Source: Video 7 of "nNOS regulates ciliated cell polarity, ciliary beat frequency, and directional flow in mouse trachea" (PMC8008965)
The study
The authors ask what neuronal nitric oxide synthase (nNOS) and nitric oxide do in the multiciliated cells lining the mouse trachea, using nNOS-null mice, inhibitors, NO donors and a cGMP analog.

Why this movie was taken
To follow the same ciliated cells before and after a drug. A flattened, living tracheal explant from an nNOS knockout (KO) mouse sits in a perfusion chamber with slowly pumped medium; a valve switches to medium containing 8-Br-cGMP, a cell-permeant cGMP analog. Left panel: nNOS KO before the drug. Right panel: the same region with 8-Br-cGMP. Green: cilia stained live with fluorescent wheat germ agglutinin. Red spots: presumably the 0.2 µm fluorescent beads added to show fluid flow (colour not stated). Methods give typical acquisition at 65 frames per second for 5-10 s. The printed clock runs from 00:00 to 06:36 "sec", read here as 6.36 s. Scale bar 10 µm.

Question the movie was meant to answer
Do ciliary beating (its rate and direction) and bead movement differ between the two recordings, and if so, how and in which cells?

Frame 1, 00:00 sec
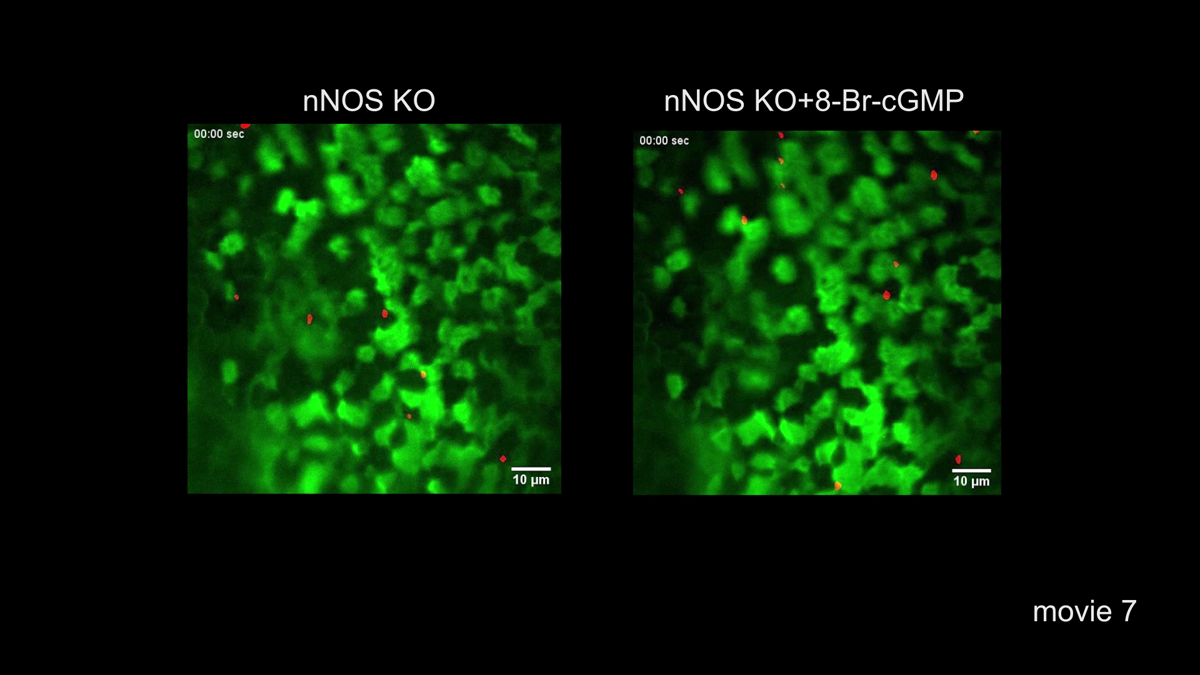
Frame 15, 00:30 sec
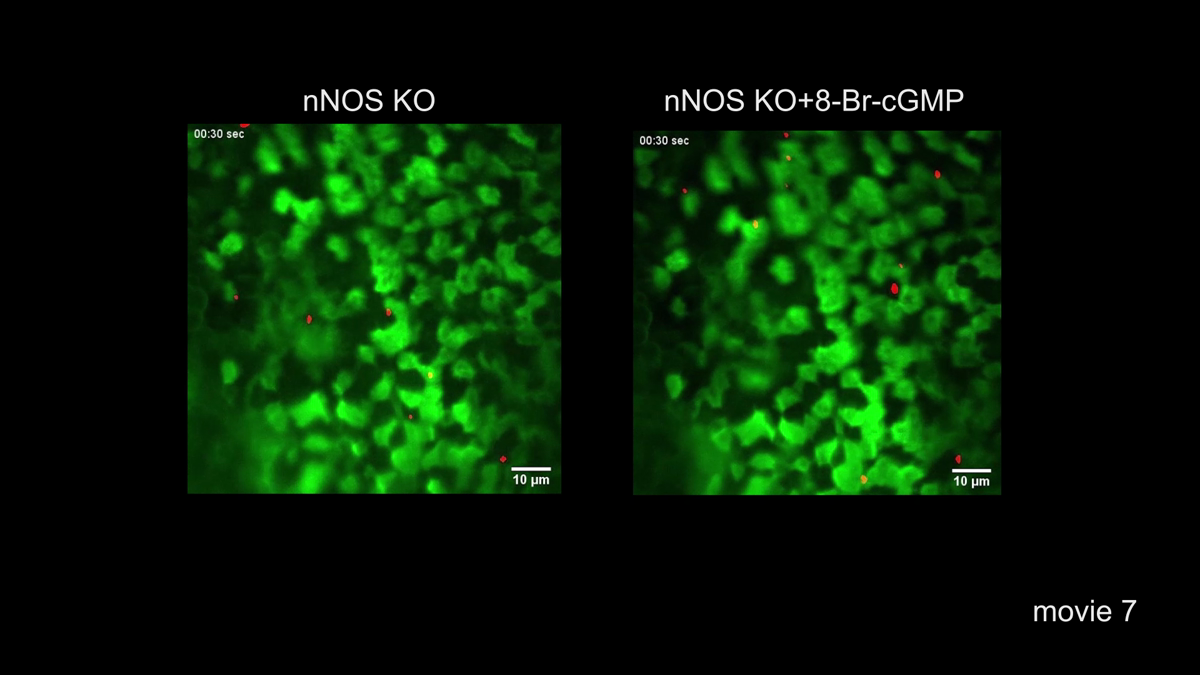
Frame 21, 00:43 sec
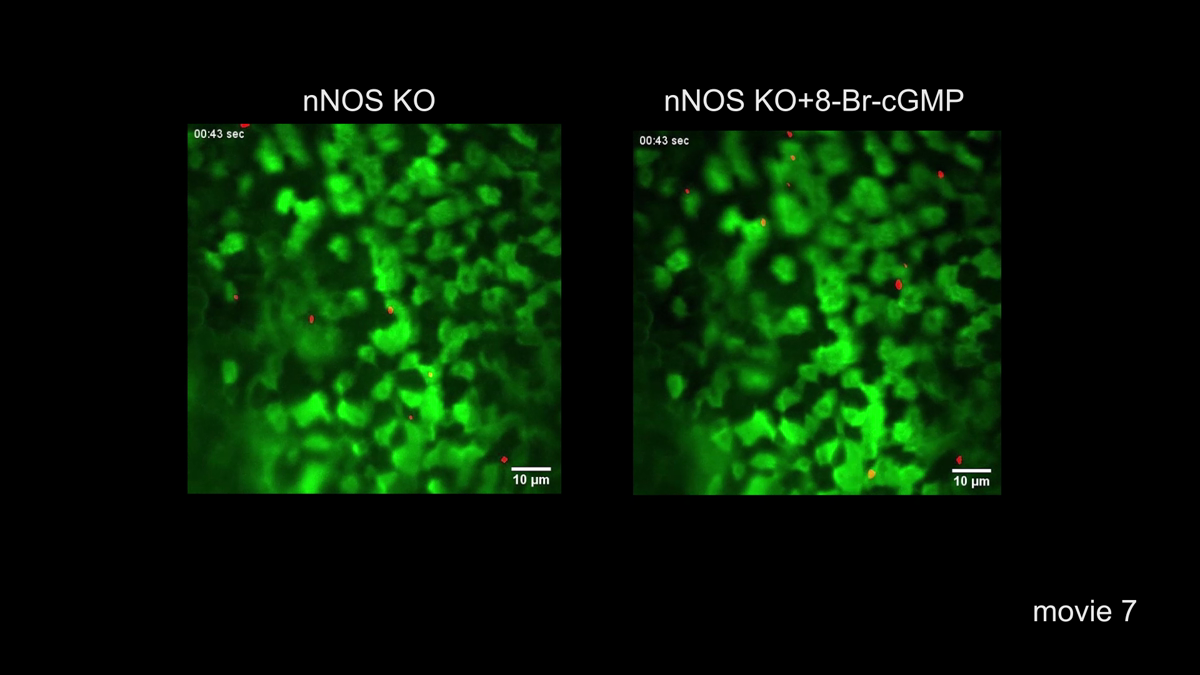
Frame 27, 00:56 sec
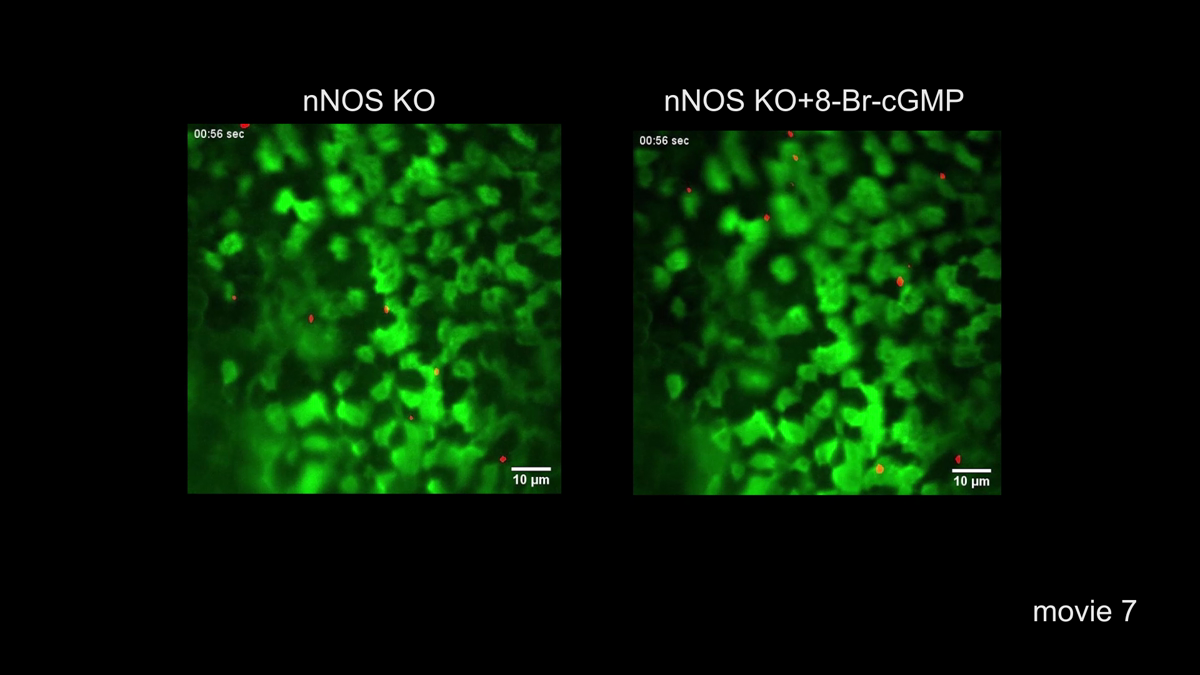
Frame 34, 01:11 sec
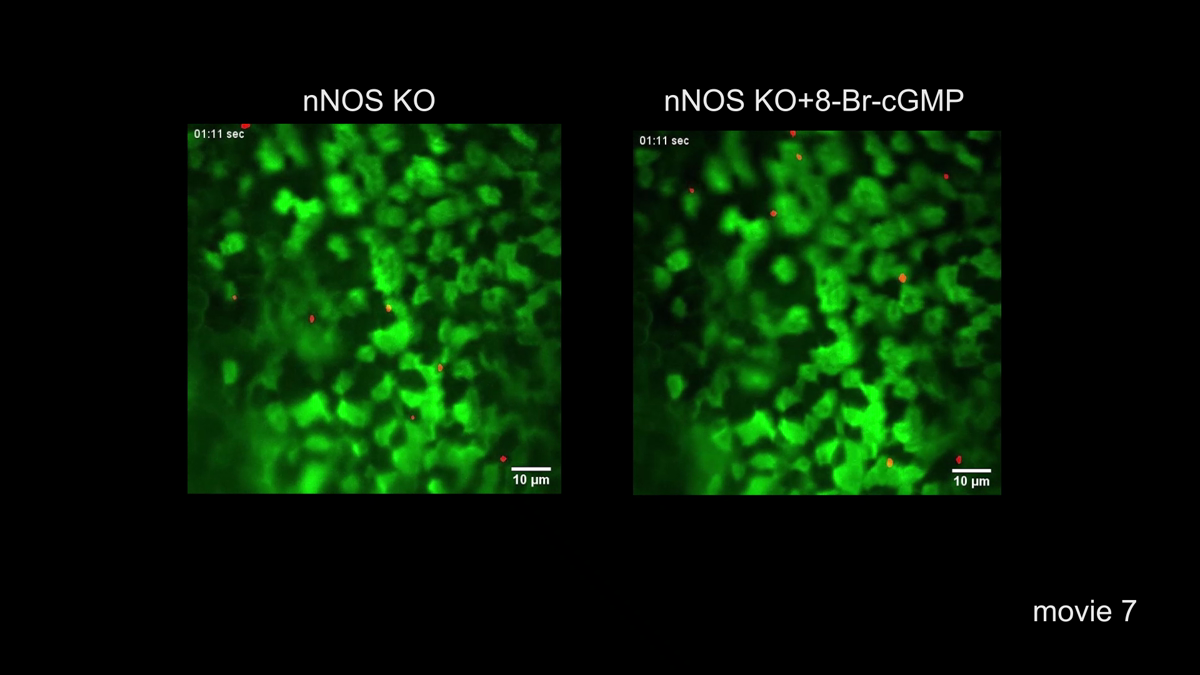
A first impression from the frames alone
Beating roughly triples with the cGMP analog, but the best bead speeds hardly differ: less transport per stroke?. Seen/measured earlier: matched tufts rise from a median near 2 to near 6 beats a second. Yet one untreated bead covers about 17 µm by 03:47, about 5 µm/s if the clock counts 65 frames a second, and the main treated paths average about 4-6 µm/s. Inference: if nearby beat rates are near those medians, the untreated bead gains about 2 µm per beat and treated beads less than 1 µm. The analog may therefore speed strokes while shrinking their amplitude or forward-backward asymmetry. In that case the main gain would be in how many patches pump and how steadily, not in top speed. The beads cross different cells at unknown heights, so this is a lead and not a result.

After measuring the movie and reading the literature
Less flow per cilia beat is not shown
A cGMP-like drug makes mutant mouse windpipe cilia beat about two and a half times faster and the fastest beads move about twice as fast, but with only two well-moving beads before the drug this movie cannot show that each stroke carries less.

The deciding test, many beads at one height over the same tufts, cannot be run on this movie, and one count here goes against my reading. Only two untreated beads move well. By the main measure 10 of 11 treated movers gain less distance per beat than the slower of those two; over nine choices of radius and frequency measure it is 6 to 11 of 11, p 0.026-0.51. So the first reader's idea is not disproved. It is not supported either, for three reasons.

First, its starting point is wrong for the fastest beads. The upper treated beads do match the best untreated bead (3.8-5.7 against 4.4 µm/s), but two of 11 treated movers, in the lower centre, run at 10.4-10.5 µm/s, or 8.6-9.7 smoothed. Second, the result hangs on which beads count. Movers only leaves out untreated beads that hardly move; with all free beads, 6 against 12, treated is no lower (0.70 against 0.54 µm per beat, not significant). Best against best is 1.3 against 1.6 by peak frequency and 1.31 against 1.23 by centroid. One pair of tracks within 6 µm has equal speeds, in the idea's favour. Third, in 3 of 3 movies where a drug raises beat rate, bead speed rises at least as much. ODQ, which slows beats, drifts the other way in its movie, yet the paper's own ODQ bars show flow falling more than beat rate. Those fields hold different cells.

The faster beating is real. A 7.2-7.3 Hz image vibration had to be reduced first. In matched tissue the median rises from about 2 to 6 Hz, and 55 of 72 tufts rise, median ratio 2.5.

Stroke size is untested. Fluorescence swing falls to about two thirds in the active half (27 of 36 tufts), and raw swing falls slightly over all 72 (0.88, p = 0.028), but normalised by brightness there is no clear change (0.96, p = 0.16). Swing is a weak proxy, and stroke timing cannot be read at four to five frames per beat.

The paper already gives velocity 1.9-fold and CBF threefold in KO (Fig 7). It says severely uncoordinated regions are not rescued, which could make flow lag beat rate with unchanged strokes; I did not measure that. Serotonin in mouse trachea raises both nearly in step. I judge the finding an effect of few, unevenly chosen beads, at about 70%.

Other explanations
1. Smaller stroke under the analog (about 15%). FOR: in the 36 most active of 72 tufts (chosen on both panels together) fluorescence swing falls to median 0.68, 27 of 36 down; over all 72 raw swing is 0.88, 46 down, p = 0.028. Active-block displacement falls to 0.65, but that band also dropped 6.9-7.6 Hz, which removes treated beat power. V6 KO falls (0.101 to 0.063) and V4 ODQ rises as beats slow (0.017 to 0.033). AGAINST: normalised by brightness, all 72 tufts give ratio 0.96, p = 0.16; swing loss does not follow frequency gain (r = 0.16); blocks chosen on the treated panel alone rise 1.47-fold; V5 rises slightly; V2 median rises but 90th centile falls. Swing is not tip excursion; video compression is untested.
2. Less power/recovery asymmetry (cannot tell): 4-5 frames per treated beat.
3. Coordination limits flow, so flow rises less than beat rate with unchanged strokes (plausible): the paper says severely uncoordinated regions are not rescued. Not measured here.
4. Pump drift added to both panels: would inflate untreated distance per beat. Untested; nearly motionless untreated beads argue against it only if they are free.
5. Bead height: untestable.
6. Aliased beats above 15 Hz: unlikely but not excluded by the movie; the paper's wild-type rate is 9.8 Hz.

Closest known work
Nearest: PMC8008965 (source, opened): same experiment, velocity 1.9x vs CBF 3x in KO. Different: no per-beat or amplitude analysis. PMC2654158 (opened, passages): serotonin in mouse trachea, CBF 8.9 to 17.0 Hz and particle speed 38.9 to 83.4 µm/s, near proportional; other drug, wild type. PMC11312401 (opened, passages; figures from abstract): isolated mouse tracheal cilia, pH raises frequency and bend distance together; no cGMP analog tested in the passages read, no flow. PMC4588039 (opened, passages): cGMP and cilia review; my word search returned only a protozoan passage. PMC10707002, PMC6321431 (abstracts only): amplitude is regulated as well as frequency. Left as new: nothing established; only the unproven fall in swing in active KO tufts.

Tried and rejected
Beat rate from bead wiggle: no clean beat peak. Spectra before registration: peak map dominated by the vibration line. Path-matched speeds: one pair only. Amplitude with 6.9-7.6 Hz removed: biased against treated beats, replaced by a registered full band. V4 speeds with a default scale: corrected after reading its bars. Fixed red spots as tissue marks: their positions disagree with the tissue match, so not used. My first report gave a 61 ms clock remark that was not measured and understated the 10 of 11 count; both are corrected.

